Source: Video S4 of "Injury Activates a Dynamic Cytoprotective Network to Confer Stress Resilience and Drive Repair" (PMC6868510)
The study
The authors use a laser to wound the epithelium of living Drosophila embryos, film the repair, and use reporters and genetic manipulation to study how the tissue copes with stress, including reactive oxygen species, after injury.

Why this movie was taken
It follows a reporter of Nrf2 activity (Drosophila CncC, a regulator of the antioxidant response) in a wounded embryo with no knockdown. Green is ARE-GFP, a transcriptional reporter of Nrf2 activity. Magenta is Moesin-mCherry, an actin-binding marker driven ubiquitously by da-Gal4 and used to show the epithelium. There are two panels: the upper is the merge of green and magenta (label "Nrf2(ARE)GFP; da>moe-mch"), the lower is the green channel alone (label "Nrf2(ARE)-GFP"). The asterisk in each panel marks the wound. Time-points are 7 min apart; the printed clock runs from 29 to 141 min, presumably time after wounding, though its zero is not stated. Scale bar 10 µm.

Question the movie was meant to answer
Does Nrf2 reporter signal in the epithelium change after wounding, and if so, when and where?

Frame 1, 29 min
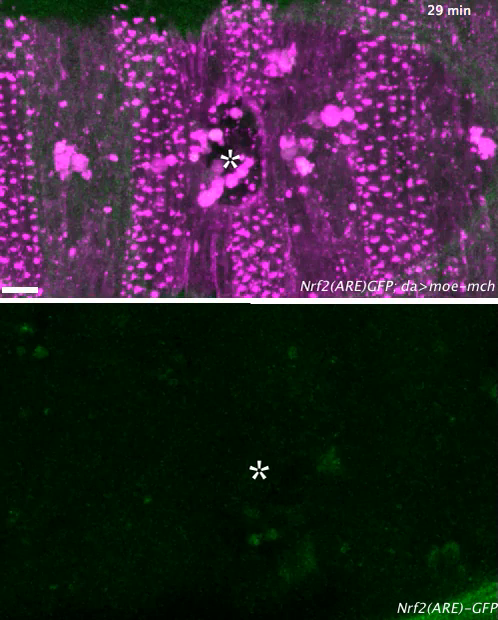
The tissue is the epidermis of a late Drosophila embryo, a single cell layer whose segmental belts are studded with Moesin-mCherry-rich points, probably actin-based denticle precursors. The laser has destroyed a patch of cells across one belt, and the gap, roughly 15 by 30 µm, is still open. Moesin-mCherry is enriched along parts of its margin, consistent with the actin cable that, in other embryonic wounds, draws leading-edge cells together alongside protrusions. The large, bright, rounded bodies in and around the gap are probably hemocytes, the embryo's macrophages, loaded with debris, although shape alone cannot prove this.

Wounded epithelia and recruited hemocytes are known to produce reactive oxygen species, which help signalling and defence but can damage surviving cells. Normally Keap1 restrains CncC; oxidative stress releases it to bind antioxidant response elements with Maf-S and switch on detoxifying genes. ARE-GFP reports that transcription, so its signal must lag behind activation while GFP is made and matures.

At 29 min, the epidermis shows little ARE-GFP, with only faint scattered patches and no ring around the wound. Either CncC is not yet active, or GFP has not yet accumulated. The experiment asks whether, and in which cells, this defence switches on as repair proceeds.

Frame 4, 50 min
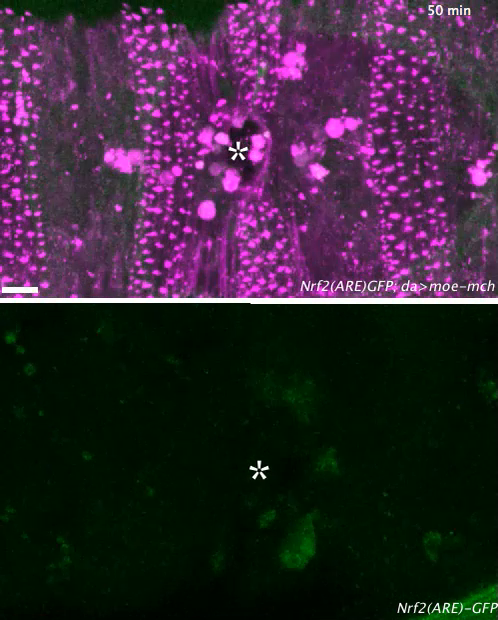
The epidermis is closing the wound while its first localized antioxidant response emerges. The gap has shrunk to about 10 by 20 µm, with Moesin-mCherry still enriched along its curved margin. Neighbouring belts bend inward and some cells look stretched, as expected if an actomyosin cable and leading-edge protrusions pull the sheet together; in other embryonic wounds, cells several rows back also stretch toward the gap (PMC3994776).

In the merge, ARE-GFP stands out by 43 min in one slender cell of the wounded belt, about 20 µm from the wound centre, and more weakly in a cell beside it. The first lies among denticle points and tapers toward the gap, so it is probably epidermal. CncC was probably activated earlier, with GFP only now accumulating. Equally near cells stay dark, so this is not a global brightness change; cells may differ in oxidant exposure or Keap1-CncC sensitivity.

The GFP-only panel also gains two patches near its wound, but its pattern does not match the merge and may come from another field, so hemocytes or autofluorescent debris remain possible there.

One bulky Moesin-rich cluster has moved about 10 µm toward the wound, mostly after 36 min, which strengthens the hemocyte interpretation.

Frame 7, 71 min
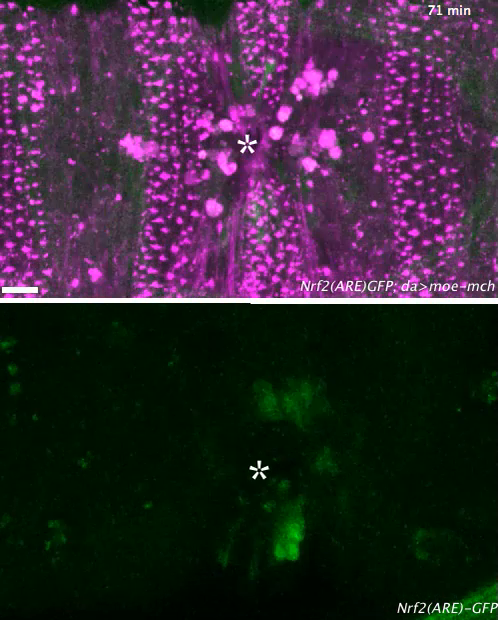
The epidermis has nearly sealed while its antioxidant response strengthens. By 64 min the gap is small, and at 71 min no clear hole remains, apart from a dark sliver a few micrometres across beside the seam (the asterisk hides part of the site). Moesin-mCherry-rich margins converge where the two halves of the cut belt meet, and flanking cells are still drawn out toward the seam.

In the merge, ARE-GFP rises in both halves of the wounded belt, roughly 15–25 µm from the wound. The slender cell that lit first is brightest at 64 min, and the opposite half follows by 64–71 min. GFP lies among denticle points rather than in the rounded bodies, which strengthens epidermal identity, and faint streaks appear in neighbouring stretched cells. The GFP-only panel likewise shows two groups on opposite sides of its wound; one narrows, so compaction may concentrate its GFP, but the other brightens without obvious narrowing, so newly made or newly matured GFP is likelier.

Cells nearest the seam remain dim, perhaps because damage limits their GFP synthesis. Probable hemocytes at the margin shift several micrometres outward as the gap closes.

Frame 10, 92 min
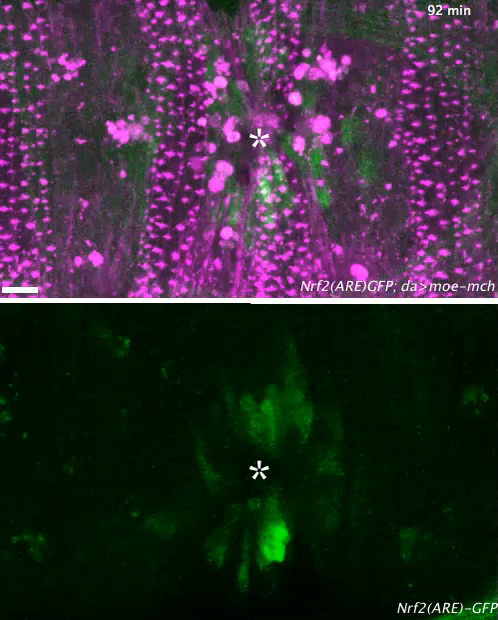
The epidermis is extending its antioxidant response to more of the cells surrounding the closed wound. In both panels the first ARE-GFP-positive groups brighten further, while from about 78 min fainter, elongated cells appear on the flanks, roughly 15–30 µm from the seam. The patches are therefore joining into an incomplete, uneven halo. More distant epidermis changes little, so the cue is local, probably oxidants or other damage signals acting on CncC. In other embryonic wounds an immediate calcium wave crosses several cell rows and drives hydrogen peroxide release (PMC3629559), so a signal reaching this zone is plausible, but neither is reported here. Late-appearing cells may have been activated later, or more weakly and only now cross detection.

Moesin-mCherry shows no reopening of the main gap, although the small dark spot beside the seam persists, and flanking cells stay drawn toward the seam. GFP thus accumulates after closure, but because GFP is long-lived, this does not prove that oxidative stress continues. The centre remains dim, perhaps because its cells are damaged or thinly stretched.

The probable hemocytes linger, yet their bulky bodies do not match the elongated GFP shapes, further supporting an epidermal source.

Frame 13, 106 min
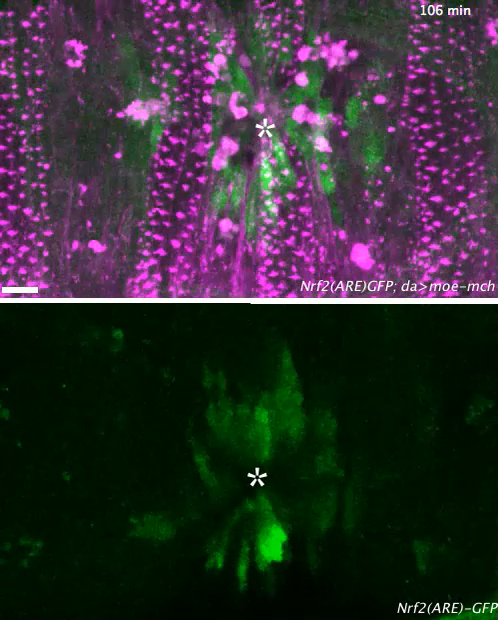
The epidermis keeps strengthening its antioxidant response well after closure, both in early cells and in weaker ones now crossing detection. Between 92 and 106 min, ARE-GFP rises gradually in tapered cells converging on the seam and in additional cells beside the earlier groups. In the merge, belt cells positive since about 71 min still brighten. One very bright patch in the GFP-only panel changes little, but it sits at the top of the display range, so no biological plateau can be inferred. A faint patch about 30 µm from the wound also brightens, yet more distant ones do not. The halo is fuller but still uneven, as expected if CncC activation depends on local damage signals and each cell's sensitivity.

Positive cells now reach within several micrometres of the seam, so dimness is confined to a smaller core than before. Their stretched shapes suggest that the closed sheet has not fully relaxed. A spot 4–5 µm across, about 9 µm from the marked wound centre, lacks both markers: perhaps a residual pinhole or an unlabelled dead cell.

Probable hemocytes remain, and one cluster shifts about 5 µm toward the wounded belt. A few bodies overlap GFP in the merge, so a minor hemocyte or debris contribution remains possible, although most signal follows epidermal cell shapes.

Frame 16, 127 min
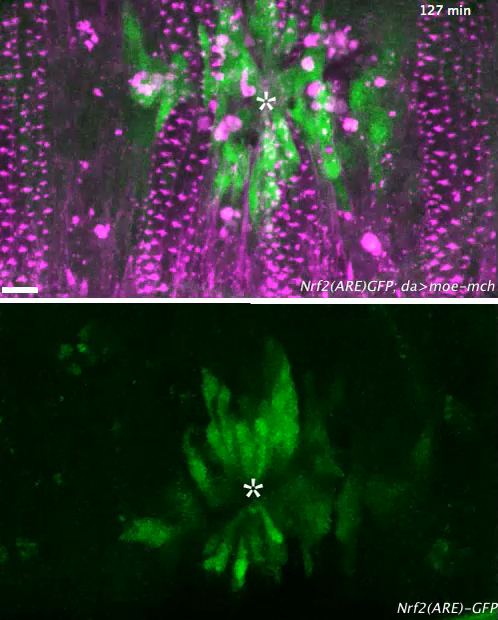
The epidermis is consolidating its antioxidant response into a broad rosette of ARE-GFP-positive cells around the closed wound. From 113 to 127 min, most tapered cells converging on the seam brighten together, and cells 20–40 µm away on both flanks become clearer. In the merge, positive areas now come within 5–10 µm of the seam, so the dim core has largely filled in. Continued CncC-driven transcription or delayed GFP maturation could cause this. More distant epidermis still stays dim, so the response remains tied to the injury.

In the GFP-only panel, one intense patch disappears between 106 and 113 min, exposing slender positive cells in its place, while its neighbours keep brightening. Stable GFP would not normally be degraded so fast; more likely an overlying hemocyte, debris or a shed cell left the imaged volume. No matching loss occurs in the merge. The two patterns do not superimpose and their tissue drifts differently, so they are probably separate fields or embryos; cell identity must be read from the merge alone.

Moesin-mCherry shows cells still drawn toward the seam and probable hemocytes still nearby, so the epidermis maintains its reporter signal while tissue shape and inflammation remain unresolved.

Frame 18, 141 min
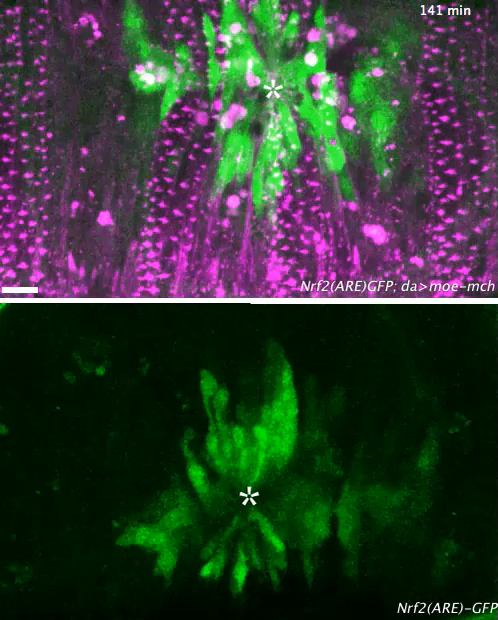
The epidermis is still building its antioxidant response long after closure, mostly by adding GFP to cells already committed to it. From 127 to 141 min, ARE-GFP rises gradually in the tapered cells meeting at the seam. A flank group about 20–35 µm away grows as a dim neighbour becomes clearly positive, and a diffuse opposite flank also strengthens. The two panels do not align, yet both show this gain, while distant epidermis stays dim.

GFP now fills whole cells with sharp borders, and some denticle-bearing cells beside them remain negative. This fits each cell switching CncC on according to its own oxidant exposure or Keap1-CncC sensitivity. Bright overlap with a rounded cluster still permits a hemocyte or debris contribution.

Over the movie, reporter signal climbs from near-absence to a broad, uneven, wound-centred rosette, probably protecting surviving cells from oxidative damage. Neither oxidants nor protection is measured here, and no decline appears by 141 min, so the response's duration remains unknown.

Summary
The embryonic epidermis closes a laser wound and, on a slower course, builds an antioxidant response in the surviving cells around it. At 29 min the gap is open, its margin partly enriched in Moesin-mCherry, and ARE-GFP is near background. Surrounding cells stretch inward, probably pulled by an actomyosin cable and protrusions, and the main gap is closed by 71 min, although a dark spot a few micrometres across persists beside the seam. Rounded Moesin-rich bodies, probably hemocytes, stay nearby throughout.

In the merge, ARE-GFP first stands out by 43–50 min in a slender cell of the wounded belt about 20 µm away, then in both belt halves by 71 min. Flanking cells join from about 78–92 min, and by 127–141 min a broad, uneven rosette surrounds the seam, while distant epidermis stays dim. In the known pathway, oxidative stress frees CncC from Keap1 to drive detoxifying genes (PMC4883770), so damage-derived oxidants probably trigger this pattern. GFP must be made and mature, so activation began before the visible rise. GFP's stability means that late brightness does not prove continuing stress.

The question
Yes: Nrf2 reporter signal rises after wounding, locally and with a delay. The movie answers this clearly for the overall change, and both panels show it. Signal is near background at 29 min, localized at 71 min, spread around the wound at 92 min, and strong at 127 and 141 min, mostly within about 40 µm of the seam.

Timing and cell identity are answered only partly. Filming starts at 29 min, GFP lags behind CncC activity, and no decline is seen by 141 min. Cell shapes and denticles in the merge point to epidermis, but hemocytes may contribute. The GFP-only panel does not superimpose on the merge and is probably another field or embryo; its brightest early patch vanishes between 106 and 113 min, so that patch may not have been epidermis. The paper's film of another reporter, gstD1-GFP, shows a similar wound-centred rosette, but without an unwounded or knockdown ARE-GFP control this movie cannot establish oxidants or CncC as the cause.

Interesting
1. Sharp-bordered positive cells lie beside negative cells at similar distances from the wound (127–141 min). Cells may differ in oxidant exposure or Keap1-CncC threshold. The pattern is clear; the cause is a guess. Imaging an oxidant sensor with ARE-GFP, and making Keap1 or CncC mosaic clones, would separate these.

2. Cells around the seam remain drawn into a rosette about 70 min after closure, and many of them are ARE-GFP-positive. Residual tension might prolong or modulate stress signalling, but shared proximity to damage could explain the overlap. I am confident of the shape, not of the link. Measuring recoil after laser cuts, and altering myosin activity without a wound, would test it.

3. A rounded Moesin-rich cluster about 35 µm from the seam overlaps strong GFP at 127–141 min. Embryonic macrophages can activate ARE-GFP reporters in other work (PMC10067972), so hemocytes might activate CncC here, carry ingested GFP, or merely lie over positive epidermis. Confidence is low. A hemocyte marker, optical sections and tissue-specific CncC knockdown would distinguish these.

